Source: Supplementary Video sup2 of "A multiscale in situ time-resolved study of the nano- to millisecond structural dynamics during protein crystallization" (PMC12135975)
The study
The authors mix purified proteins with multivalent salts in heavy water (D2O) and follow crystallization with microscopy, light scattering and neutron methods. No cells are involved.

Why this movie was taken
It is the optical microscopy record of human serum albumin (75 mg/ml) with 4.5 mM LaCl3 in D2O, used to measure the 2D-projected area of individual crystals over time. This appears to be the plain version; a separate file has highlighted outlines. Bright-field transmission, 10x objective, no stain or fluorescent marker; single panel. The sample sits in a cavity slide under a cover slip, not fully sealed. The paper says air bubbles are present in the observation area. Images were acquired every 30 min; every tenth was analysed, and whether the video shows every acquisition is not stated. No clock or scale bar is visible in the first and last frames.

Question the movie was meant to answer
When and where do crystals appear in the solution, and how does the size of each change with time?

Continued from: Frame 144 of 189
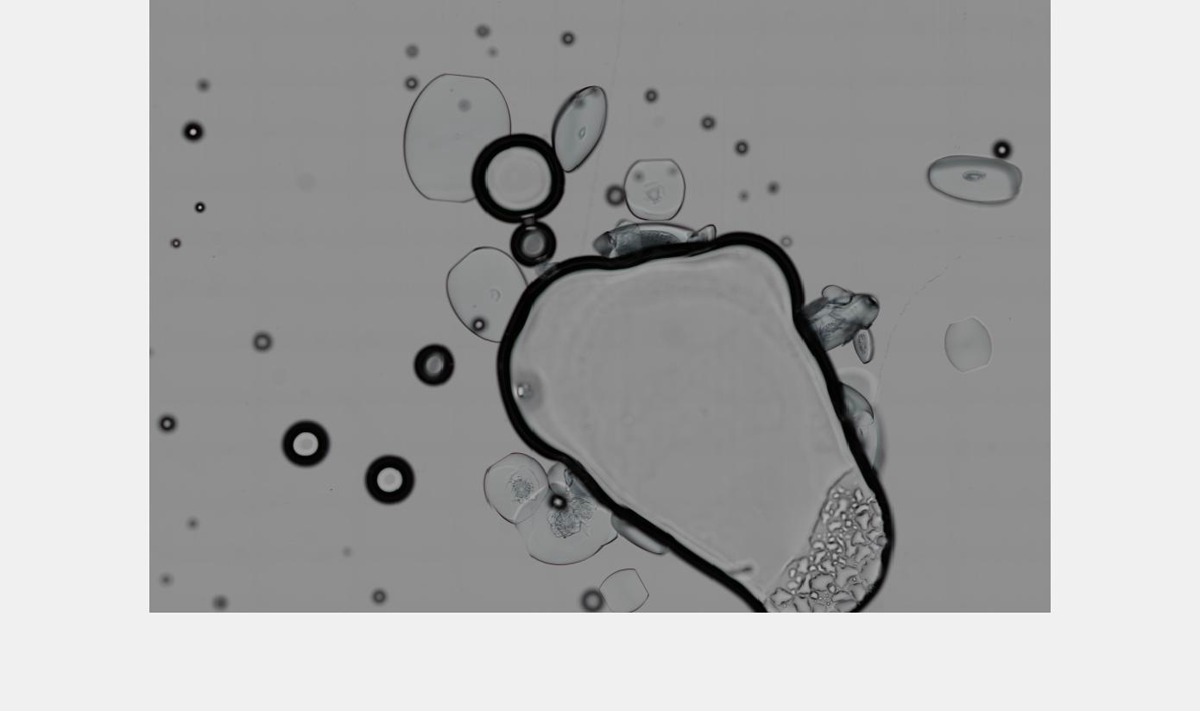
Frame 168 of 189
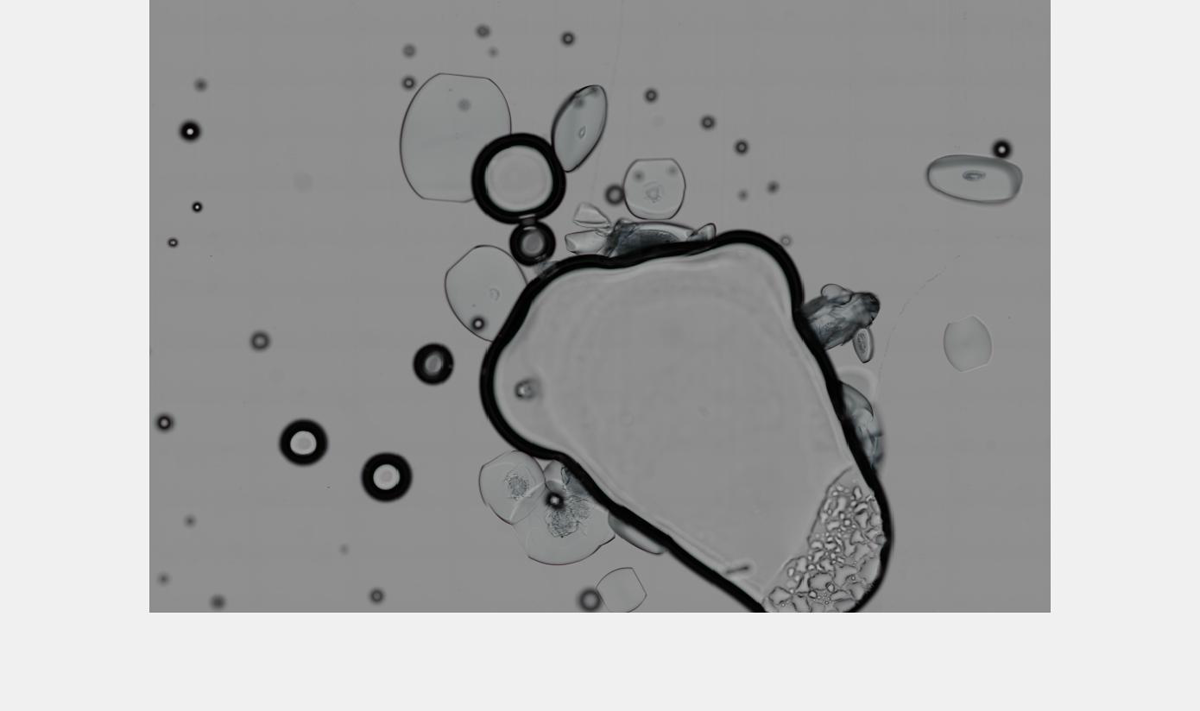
Albumin's crystals have stopped growing measurably, and mechanical failure at the large bubble is now the main change. Early in the interval, the crystal above the bubble breaks abruptly, between frames 148 and 150: its darkened left tip is replaced by clear angular pieces lying further left. They appear near full size while isolated plates hold theirs, so they are almost certainly fragments rather than new crystals. Weak, water-mediated contacts make protein crystals brittle, and drying, interfacial pull or both could have cracked this one. The pieces' clarity suggests that the dark tip was a strained, fissured or partly dried region that cleared once released into solution, not permanently disordered protein.

The stranded particle's halo later contracts, supporting drying of a retained liquid film. Another crystal low on the right flank becomes more streaked.

The bubble still bulges leftward between its pinning crystals. The crystals and small bubbles to its left are not carried with it: their apparent displacement between the first and last frames is image misalignment, which also explains the largest plate's apparent widening. In the lower-left cluster, the bright seam across the left crystal is the long-standing overlap with its neighbour rather than a fresh crack.

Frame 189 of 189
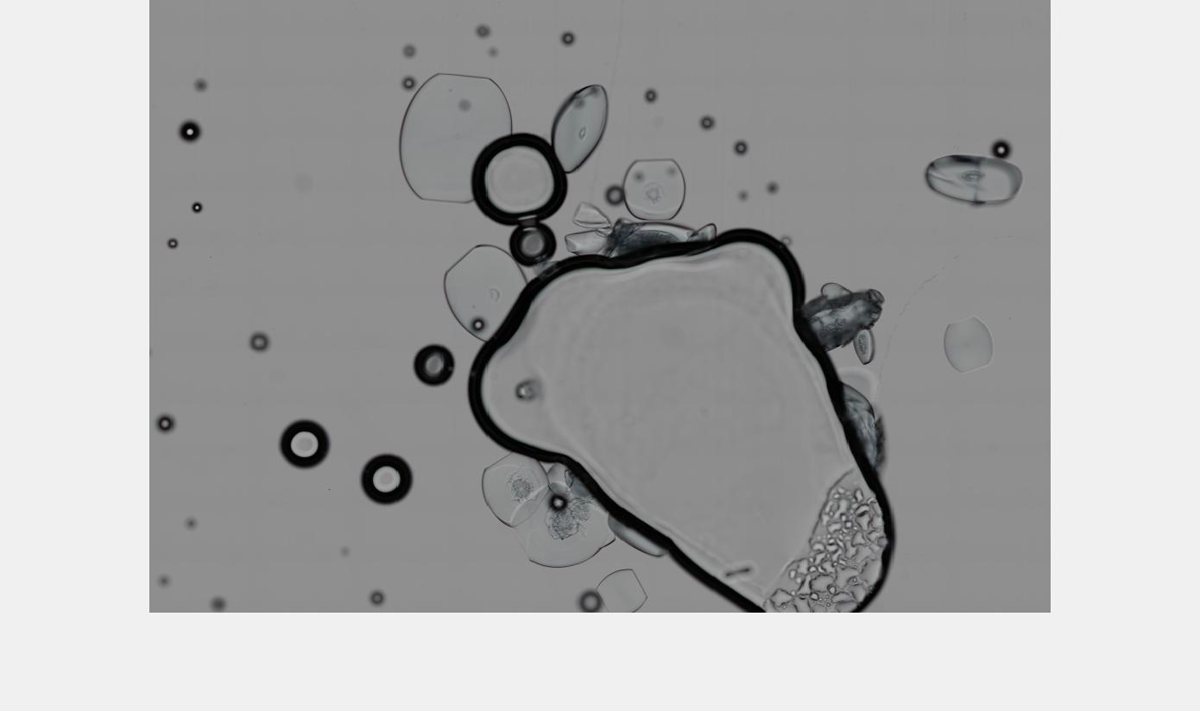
Albumin's crystals remain at their final size, but internal damage now reaches one well away from the large bubble. The elongated crystal at far right is clear at frame 178 and carries a pale streak from its left end by frame 180; from frame 188 strong dark and pale bands cross its interior within a nearly unchanged outline. This stepwise change is probably cracking or delamination rather than growth. The large bubble's gas interface therefore cannot be the only cause. This crystal does abut a small bubble, so local drying remains possible; so do osmotic stress as evaporation concentrates the solution and strain built in during growth.

Damage also spreads along the large bubble's right flank. The upper crystal there becomes darker and more streaked, and the two lower ones, until now mostly clear, become fissured by frame 182, with a dark jagged margin along the lower one. The bubble still bulges leftward, while the lower-left cluster stays in place.

The largest plate and the isolated right-hand plate show no measurable gain, and no new crystal appears. Growth has plateaued, probably near solubility, though bright-field cannot confirm dissolved albumin or lattice order.

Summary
Human serum albumin normally stays dissolved through charge repulsion; La³⁺ probably weakens this by binding surface carboxylates and may also bridge molecules, although albumin crystals with yttrium are reported to rely mostly on direct protein contacts (PMC10698144). The highlighted version's analysed images fall ten frames apart here, with two steps of twenty early on, matching every tenth acquisition. The movie therefore almost certainly shows every 30-minute image and spans about 94 h.

Albumin began with smooth patches, probably a protein-rich liquid, which partly rounded or merged, then thinned into specks by frame 12 (~6 h). Thinning began before any crystal was visible. The first crystal appeared around frame 8 (~4 h) and was a clear plate by frame 27 (~13 h). Crystals appeared at staggered times and grew while the specks vanished, the last by frame 96 (~48 h), suggesting that dense material redissolved and helped feed them. Old and young plates added similar widths, pointing to surface attachment as the limiting step. The edge advance slowed gradually from before frame 51 and nearly stopped by frame 144 (~72 h), probably as dissolved albumin approached solubility. Mechanical damage followed abruptly: the right-flank crystal streaked at frame 123 (~61 h), the crystal above the bubble broke between frames 148 and 150 (~74 h), and the far-right crystal cracked from about frame 180 (~90 h).

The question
Largely answered for this field. Crystals appear from about frame 8 to about frame 80 (~40 h), mostly before frame 60, both in clear solution and near dense patches or bubble rims. Their true nucleation times are earlier, below resolution. Isolated plates give the best size record. The largest gains roughly sevenfold in projected area from frame 27 to 72, then nearly half as much again by frame 144, with no reliable gain afterwards. The isolated right-hand plate, born near frame 42, roughly doubles from frame 72 to 144, then plateaus. Bubble-covered, overlapping, tilted, cropped or broken crystals are unreliable, and brief image misalignment can mimic few-pixel movement. Without a scale bar, absolute areas and rates remain open.

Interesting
First, dense albumin dwindles as crystals grow, yet the largest plate starts in clear solution, and the companion preparation with 4.875 mM LaCl₃ grows crystals without visible patches. The patches are thus not required; they may act as a reservoir, though their early fading was probably remixing. I am moderately sure of a late reservoir role. Removing the dense phase by centrifugation and measuring dissolved albumin and crystal counts would test this.

Second, several crystals near patches keep a granular core that does not grow but reshapes, its granules merging or its ring contracting. This favours engulfed dense or liquid material, yet simpler core marks also occur in crystals grown in clear solution, so early growth defects remain possible. Confidence is low; labelled albumin with confocal imaging, or X-ray topography, could separate them.

Third, crystals fail as growth ends, mostly at the large gas interface but long after first touching it. Drying or interfacial pull is likely there; the far-right crystal, beside a small bubble, could instead reflect osmotic or growth strain. Crystals touching the companion preparation's large bubble also become streaked late. Fracture of the upper crystal is nearly certain, its cause not. Sealed, bubble-free chambers and humidity-controlled diffraction would test this.

